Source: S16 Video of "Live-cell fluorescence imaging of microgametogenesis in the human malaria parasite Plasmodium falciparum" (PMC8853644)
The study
The authors develop a way to film living male gametocytes of P. falciparum (strain NF54, cultured in human red blood cells) as they turn into male gametes, using commercial dyes and a widefield microscope. Gametocytes are activated at room temperature (21 °C) in ookinete medium containing xanthurenic acid, which mimics the mosquito midgut.

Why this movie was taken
It is one of several examples of exflagellation, the late stage of the process, about 15 min or more after activation. No drug treatment is mentioned. Magenta is SiR-tubulin (microtubules, including axonemes), green is WGA-488 (host red blood cell membrane) and blue is Vybrant DyeCycle Violet (DNA; signal proportional to DNA mass). Single panel, one focal plane (2D), 100x oil objective, so objects can move in and out of focus. 28 frames, taken with no delay between them; the exact frame interval is not given. No clock or scale bar is visible in the frames checked.

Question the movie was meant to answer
How do the microtubules, DNA and red blood cell membrane move and lie relative to one another during exflagellation?

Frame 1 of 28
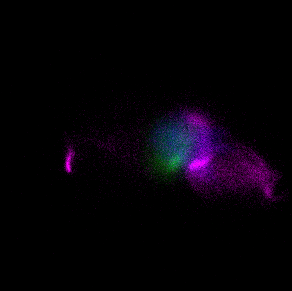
A male gametocyte of *P. falciparum* is being filmed as it releases its gametes. In earlier work, cooling and xanthurenic acid trigger cGMP and calcium signalling, which drives three rapid genome replications, from 1N to about 8N. Meanwhile, eight axonemes assemble in the cytoplasm and the parasite breaks out of its vacuole and red cell. Axonemal dynein then powers the beating that pulls each gamete out, ideally with one haploid genome. The movie asks how the axonemes (SiR-tubulin), DNA (DyeCycle Violet) and host membrane (WGA) move relative to one another in this last step.

Exflagellation is already under way. Tubulin curves around one side of the cell body to a dense segment, probably bundled or overlapping axonemes, and reaches well beyond the body as a broad, fan-like haze, consistent with a flagellum beating during the exposure or lying out of focus. A short, sharp segment on the far side is probably part of another gamete, joined to the body by a faint haze or already free. DNA signal is mostly diffuse, so much of the genome probably has yet to leave, but it extends past the WGA-labelled area toward the curved tubulin. WGA is brightest in a small patch beside the dense tubulin, on the edge facing the emerging axonemes. Host membrane may therefore be gathered at the rim where the parasite protrudes, though everything is blurred and the opening itself is not visible.

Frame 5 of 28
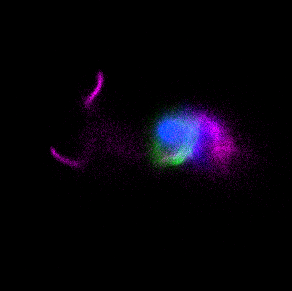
The axonemes are beating vigorously on both sides of the cell body, and each successive frame catches them in a new shape, so dynein-driven bending is faster than the sampling. On one side, tubulin first swings far out, then lies as a curved band close to the body. On the other, the single segment is joined by a second, and both change curvature. They could be two gametes or two in-focus stretches of one looping flagellum. The faint haze toward the body and their staying nearby favour attachment over a free gamete, without proving it.

The parasite's DNA at first lies about half outside the WGA-labelled area, spread beside the emerging tubulin (frames 2–3). It then gathers into a compact mass behind the WGA border, leaving roughly a third outside by frame 5. This is too quick for replication or for a nucleus to travel; the body probably rotated or moved into focus. The early view nevertheless suggests that the parasite already bulges out of its host membrane on the tubulin side. WGA now extends from its patch into a crescent and a fainter ring around the DNA mass, so host membrane still partly wraps the body while axonemes beat outside it. No DNA is visible in the distant segments.

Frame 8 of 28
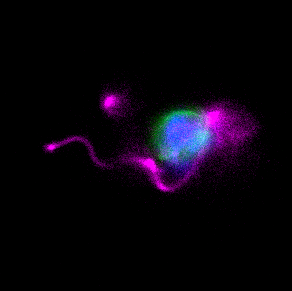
One beating flagellum now lies close enough to the focal plane to trace as a sinuous axoneme, running from its distant end to the parasite body and, apparently, around the body's edge. The stretch beside the body starts as a shallow arc and bulges progressively outward, probably because dynein-driven bending pushes a loop away from a still-anchored body. The distant end is no farther out than before, so this is beating without clear net emergence. It also makes attachment more likely, and two flagella more likely than one looping one: the other far segment has shrunk to a compact spot, as expected of an axoneme turned nearly end-on.

Dense tubulin persists on the body's opposite side while the haze beyond it changes shape, suggesting several axonemes beating from a shared exit or overlap site. Most DNA remains inside the WGA-outlined body. Faint DNA lies between body and loop, perhaps in parasite cytoplasm outside the host membrane; no DNA is visible in the outer flagellum.

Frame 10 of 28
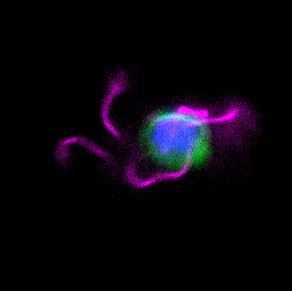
The axonemes keep beating at full vigour, and bends appear to travel along them away from the body. In the loop beside the body, the sharpest bend shifts away from the cell while the stretch behind it straightens, as expected if dynein-driven waves run from the held end toward the free end. In *P. berghei* the basal body leads each gamete out (PMC10719364), so the free end is probably the basal one; how these waves relate to the axoneme's base therefore stays open. The outer tips gain little ground, so this is still beating without clear emergence.

The second far flagellum swings from near end-on into a long arc that briefly points to the loop's bend. Either flagellum could therefore continue into the loop, and my earlier single trace is less secure.

On the opposite side, the dense tubulin resolves into a thick bar along the body edge and a separate axoneme extending outward, supporting several overlapping axonemes. The loop's inner end now overlaps the body between the DNA mass and a brighter WGA patch, probably anchored there, though one focal plane cannot show whether it passes through the membrane. Almost all DNA now lies within the WGA outline, the faint part outside having been lost probably by body rotation or defocus, with none visible along the flagella.

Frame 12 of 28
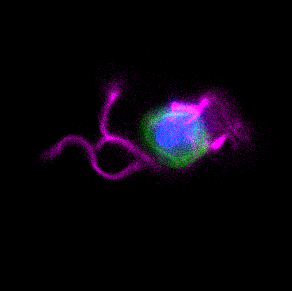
Two separate flagella are now visible on one side of the gametocyte, settling the earlier doubt about a single looping axoneme. Both can be followed from their outer ends to a common region beside the body, which strongly supports attachment. They frame a ring-shaped gap where they touch or cross, so which inner stretch belongs to which is still uncertain. One tip reaches farther out as its flagellum straightens, which unbending alone could explain, so this is not clear emergence.

The tubulin that crossed the body near the WGA patch has gone, which weakens my suggestion of an anchor there; it may simply have passed above or below the cell.

On the opposite side, the dense bar persists while the free axoneme sweeps round. A haze arc now links the bar to a bright, short segment at the body's edge, probably one flagellum curving back through focus. Weak DNA reappears outside the WGA border beside this tubulin, but most remains inside and none is visible along the two flagella.

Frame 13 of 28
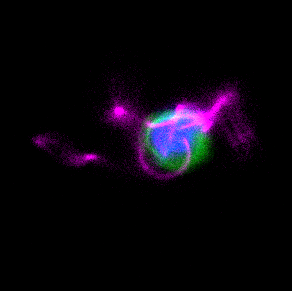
Axonemes now lie around and across the parasite body, so the coiled, body-associated part of the flagellar system has come into focus. One axoneme curves outside the WGA border, then crosses it and runs in over the DNA mass, where it fades. Another runs from the dense tubulin along the DNA's margin to the opposite edge, beside bright WGA. This partly revives the anchor I doubted last time, but a flagellum lying above or below the cell would look the same in projection.

Meanwhile, the two outer flagella leave the focal plane: one shrinks to a spot, probably near end-on, and the other to a blurred band with one sharp stretch. One of their inner stretches may have swung round to form the new arc, though continuity is lost. Such reshaping in one frame fits vigorous three-dimensional beating, perhaps with body rotation, since WGA and DNA outlines also shift. The DNA still stays with the body; axoneme overlap alone does not show genome attachment, and none is visible in the outer flagella.

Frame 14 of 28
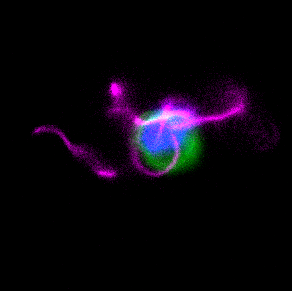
The axonemes behave in two ways here: the free flagella change shape between frames, while the tubulin coiled around the body barely does. The whole body shifts by a small fraction of its width toward the paired flagella, probably tugged by their beating. The arc crossing the WGA border and the bar beside the DNA travel with it, nearly unchanged. Shared movement makes attachment to the body more likely than a flagellum merely passing above or below, and the coil may be axoneme still held by the parasite. The stable DNA and WGA pattern argues against much rotation in this interval.

Opposite the pair, the thick projection resolves into a long, slender flagellum. Two body-associated tubulin strands converge at its base, suggesting a shared exit. It reaches farther from the body, though unbending or refocusing could explain that. The near end-on flagellum tilts into view, with haze leading to the bar's other end. DNA lies between the converging strands, but none is visible along the flagellum.

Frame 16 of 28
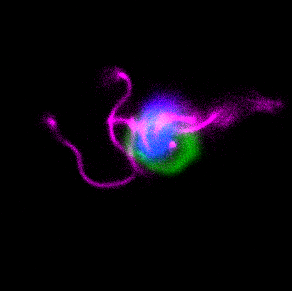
The flagella keep beating while the body tilts or rearranges, so the axoneme coil is less rigid than my last note implied. The arc beneath the body first dims, then is lost, while its inner end condenses to a spot that stays at the DNA margin. An axoneme held there and turned toward the optical axis would look like this.

The formerly near end-on flagellum unfolds into an S and follows the body's edge, along the course of the arc's outer half. It meets the other, now sinuous, flagellum beside the WGA border, so which one continues to the spot is unclear. A strand from the bar's end touches or crosses it.

DNA now forms a blurred dome beyond the tubulin, where WGA has faded, leaving a crescent around the other side. The parasite may be bulging through an opening in the host membrane, though tilting could also expose this face. The opposite flagellum reaches farther out but blurs, and no DNA is visible along any free flagellum.

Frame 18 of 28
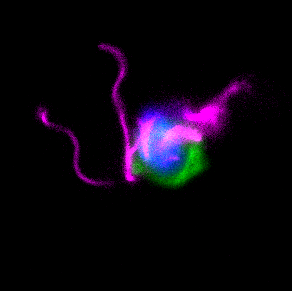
The flagella keep beating, and one makes a strong stroke: its S-bend unwinds into a nearly straight shaft, carrying its tip well beyond its earlier position. Its traceable length grows only by about a tenth, so unbending explains most of this and it is not clear emergence. The point where the strand from the body meets this flagellum slides toward the WGA crescent, and the small loop between them closes. Below it the tubulin is brighter and thicker, probably two axonemes lying together. The second flagellum now fades before reaching that stretch, so its attachment is not visible.

Opposite, the tubulin projection first forks into two arms, one pointing outward and one curving back beside the host membrane, so this side probably carries at least two flagella rather than one. They then fold into a dense cluster with a hazy extension. The earlier long reach was therefore reversible, due to bending or focus rather than lasting emergence.

The spot at the DNA margin stretches into a faint streak, as an end-on axoneme tilting would. The DNA dome shrinks, but DNA still extends past the open side of the WGA crescent, which persists as the body shifts slightly; this modestly supports a real opening. No DNA is visible along the free flagella.

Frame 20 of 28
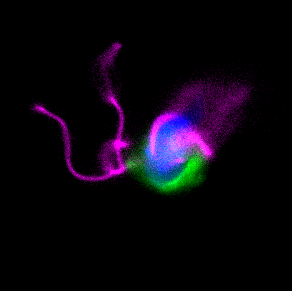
The parasite body pulls away from the paired flagella. The DNA mass and the axonemes coiled over it shift away, while a WGA-labelled knob on the host membrane stays beside the flagella's lower junction, so an arm of membrane now spans the widening gap. The membrane may stick to the flagella or simply mark the rim where they leave; the knob itself barely lengthens, so strong stretching is not shown. The sharp tubulin strand from the body shortens to a stub, but a faint tubulin haze still crosses the gap along the arm. An axoneme lying out of focus there probably keeps these gametes attached, most likely by their trailing ends, since in *P. berghei* the basal bodies emerge first (PMC10719364). The second flagellum now traces continuously to the junction, and a faint tubulin loop suggests the two are entangled there.

Opposite, the dense tubulin cluster briefly merges with the body's band, then spreads into a fan-like haze, fitting fast or out-of-focus beating. Faint DNA tapers into its base, perhaps a bulge or early genome exit, but most DNA stays in the body, where curved axonemes persist along and across it.

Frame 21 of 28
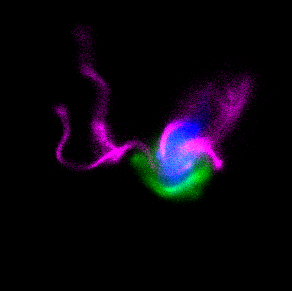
The paired flagella are linked to the parasite by tubulin. The haze that spanned the gap now sharpens into a thin strand, which runs from their junction over the tip of the WGA-labelled arm and then fades between that membrane and the DNA mass. One or both axonemes probably still reach the parasite by passing over the rim of the torn red cell. The junction has moved clear of the WGA knob, which keeps its size and its distance from the centre of the host membrane. The flagella therefore left the membrane behind without a visible recoil, so the membrane was probably not holding them under much tension.

Continued beating folds one flagellum's tip inward while the other reaches farther but blurs. Their loop collapses into a thick overlap, so they remain entangled or bundled.

WGA now forms a deeper cup, open where the DNA and opposite flagella project, strengthening the case for a real opening. Faint DNA there reaches slightly farther out beside the tubulin haze, perhaps early genome exit, but most stays in the body with its curved axonemes.

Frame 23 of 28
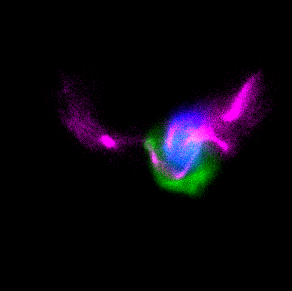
The axoneme tethering the paired flagella now shows its course across the torn red cell, and it is bending there. From the junction a faint tubulin haze reaches the WGA-labelled rim. A sharp strand then runs down beside the cup's wall and beneath the DNA mass, first as a smooth arc, then as a V with a tight bend pushed toward the host membrane. The V's far limb climbs along the DNA's other margin to the dense tubulin on the body. So the tether can be followed from rim to body, which strongly supports attachment. Dynein is probably active in this retained stretch too, although tugging from outside could also buckle it, and one focal plane cannot show whether it lies inside the cup.

DNA now sits slightly farther from the cup's floor, and the cup itself looks more angular. The parasite may be easing toward the opening, or merely tilting. The faint DNA taper beside the opposite flagella draws back to a blurred shoulder. Such a change can come from focus alone, so early genome exit is neither confirmed nor excluded.

The free flagella keep beating: the pair blurs while its junction shrinks to a bright spot, probably axonemes turned near end-on, and an opposite flagellum sharpens out of the haze.

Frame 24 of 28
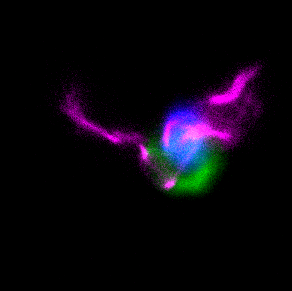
The tethering axoneme continues to bend and now bows away from the parasite. Its segment near the cup's rim moves to the outer edge of WGA, and its tight bend slides from beneath the DNA mass to the cup's outer margin, condensing to a spot. Haze joins this spot to the rim segment, and a thin straight limb still runs from it back along the DNA to the dense tubulin on the body. The axoneme therefore stays connected on both sides of the bend: a bulge moves outward along a held filament, and nothing has detached.

The host membrane on this side dims while DNA and the body's tubulin coil barely move, so whole-body tilt is less likely than a local change: the axoneme probably pushes the flexible wall aside or out of focus. It could instead lie over the wall's outer face, so a position inside the red cell is not secure.

The paired flagella's bright junction opens into a long, gently curved shaft, as expected if axonemes that were near end-on swing into the focal plane. Opposite, a straight flagellum takes on an S-bend, showing active beating. DNA stays in the body, with none visible along the free flagella.

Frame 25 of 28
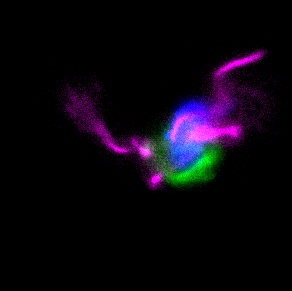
The tethering axoneme keeps bowing away from the parasite: its bend, now a compact spot, clears the WGA margin while the stretch near the cup's rim stays put and shortens to a spot, as if tilting toward the optical axis. Haze joins the two spots, and the straight limb from the outer spot to the body's dense tubulin persists, so both are probably in-focus points on one loop. Meanwhile the DNA mass and its tubulin arc shift together the opposite way, by about a tenth of the body's width. This fits the axoneme's bend pushing out as slack between body and free flagella. The outward sweep makes it less likely that this stretch is enclosed by the cup. WGA flattens from a rounded cup into a thick band, suggesting flexible host membrane is being deformed, although tilting could contribute.

Opposite, a flagellum's S-bend unwinds into a straight outer shaft with a sharp bend, and tubulin haze now links it back to the body, supporting attachment. A faint lobe of DNA reappears along this haze, broader and aimed in a new direction along with the flagellum. Its repeated appearance on this same side favours DNA lying with the axoneme, though it is too blurred to call genome exit. The paired flagella bend near their junction and blur distally.

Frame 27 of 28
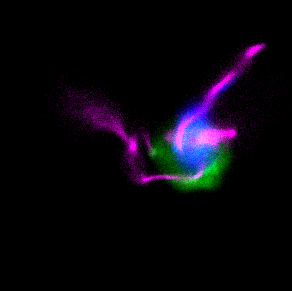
One emerging gamete now appears to carry DNA. A narrow DyeCycle Violet strand follows a free flagellum first through its S-bend and then along its straightened shaft. It fades to a thin, dimmer neck near the body but runs back into the main DNA mass in both frames, so the genome is probably being drawn out as a continuous strand, not carried as a separate cargo. Earlier work shows that the slender nucleus coils around the axoneme, beginning before the *P. berghei* gamete emerges (PMC10719364). The small offset between DNA and tubulin could reflect beating between exposures of the two dyes. The DNA that came and went on this side earlier was probably the same strand out of focus. The part beyond the body holds only about a twentieth of the displayed DNA signal, less than one genome in eight, but defocus and overlapping tubulin make this a rough minimum.

This flagellum runs continuously into the tubulin arc over the DNA mass, so that arc is probably its retained part. The arc barely shortens, so the straightening is a beat rather than clear emergence.

Opposite, the tethering axoneme refocuses into a strand that crosses the WGA band and curves up to the DNA margin. A second, short strand ends at the WGA knob, so each paired flagellum may have its own link to the body. No DNA is visible along this pair, but it is too blurred here to exclude it.

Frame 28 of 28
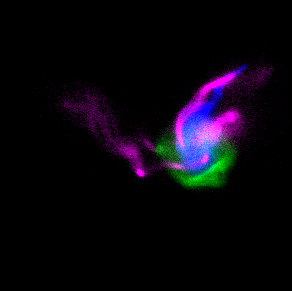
The parasite now appears to be feeding DNA into the emerging gamete. The DNA mass tapers through the open side of the WGA cup into a bright strand that meets the free flagellum, then continues along it and beyond its sharply focused stretch. The neck to the main mass is now thick and sharp, which strengthens the case that this genome is still connected. Pulling by the beating axoneme could draw out the nucleus this way. The strand holds somewhat more of the displayed DNA than a frame ago, but sharper focus alone could explain that. The slit between strand and axoneme could be a real separation or movement between dye exposures.

This flagellum bends again and its outer part blurs, while its retained arc stays along the body's edge. The tethering axoneme leaves focus in part but can still be followed: a hazy stretch joins the outer bend to a segment near the WGA margin, which curves up to a bright spot over the DNA. The short strand at the WGA knob also persists. The movie ends with most DNA in the body, host membrane still cupping it, and no gamete clearly released.

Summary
A *P. falciparum* male gametocyte is exflagellating. In earlier work, activation triggers genome replication to about 8N and assembly of eight axonemes, whose dynein-driven beating pulls gametes out. Here, axonemes are already beating at frame 1; the frame interval is unknown, so I can give no rates or elapsed times.

Through frames 1–12 the flagella bend faster than the sampling, and two become distinct on one side by frame 12; at least two more probably lie opposite (fork, frame 17). About half the DNA signal lies beyond the WGA-labelled host membrane in frames 2–3, almost none in frame 10 and roughly a quarter to a third from frame 16. The parasite therefore probably protrudes through its torn red cell throughout, seen from changing angles and focus. From frame 13 axonemes also appear along and across the body, and WGA later forms a cup. The paired flagella stay linked to the body by a bending axoneme, faint at frame 20 and traceable through 21–28. DNA tapers out beside the opposite flagella (20–21), blurs, returns (25) and becomes a strand along one flagellum, continuous with the main mass (26–28). No gamete clearly detaches.

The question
Partly answered. The free axonemes beat vigorously while those along the body change less between some frames (13–14), although they later rearrange too. DNA mostly stays in the body, lying against retained axonemes, and leaves as a thin strand along one flagellum through the cup's open side. The paired flagella leave past the cup's rim or wall instead, near a persistent WGA knob (20–28), and their tether bows outward as a loop (23–27) while staying connected to the body. One focal plane cannot show whether axonemes cross the membrane or pass above or below it, nor separate emergence from unbending. Small DNA–tubulin offsets could reflect sequential exposures.

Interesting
First, DNA accompanies one flagellum while the paired flagella show none, even when much of their length is sharp (frames 16–21). Free flagella of another cell in this study (S15 Video) also show little or none. Wild-type free gametes normally carry DNA (PMC10470552), so DNA probably enters late or lies nearer the body. Confidence is low to moderate, because faint signal is cut off in the display. Fast volumetric imaging through release, with DNA quantified per gamete, would test this.

Second, the emerging DNA is continuous with the main mass (frames 26–28). The strand holds roughly 4–8% of the displayed DNA, less than one genome in eight. The axoneme may draw out a nucleus before genomes fully separate. Confidence is moderate for continuity, low for pulling. A nuclear-envelope marker and labelled kinetochores, followed while beating is blocked, would distinguish pulling from prior packaging.

Third, the paired flagella stay entangled and tethered. Tubulin, not host membrane, is the persistent link: the WGA knob neither lengthens much nor visibly recoils when their junction moves clear of it (frames 20–21). Trailing ends still held by the parasite may therefore limit release more than the torn red cell does. Confidence is moderate for the tether, low for what limits release. Cutting the tubulin strand or the membrane knob by laser, and comparing release times with and without red-cell remnants, would test it.

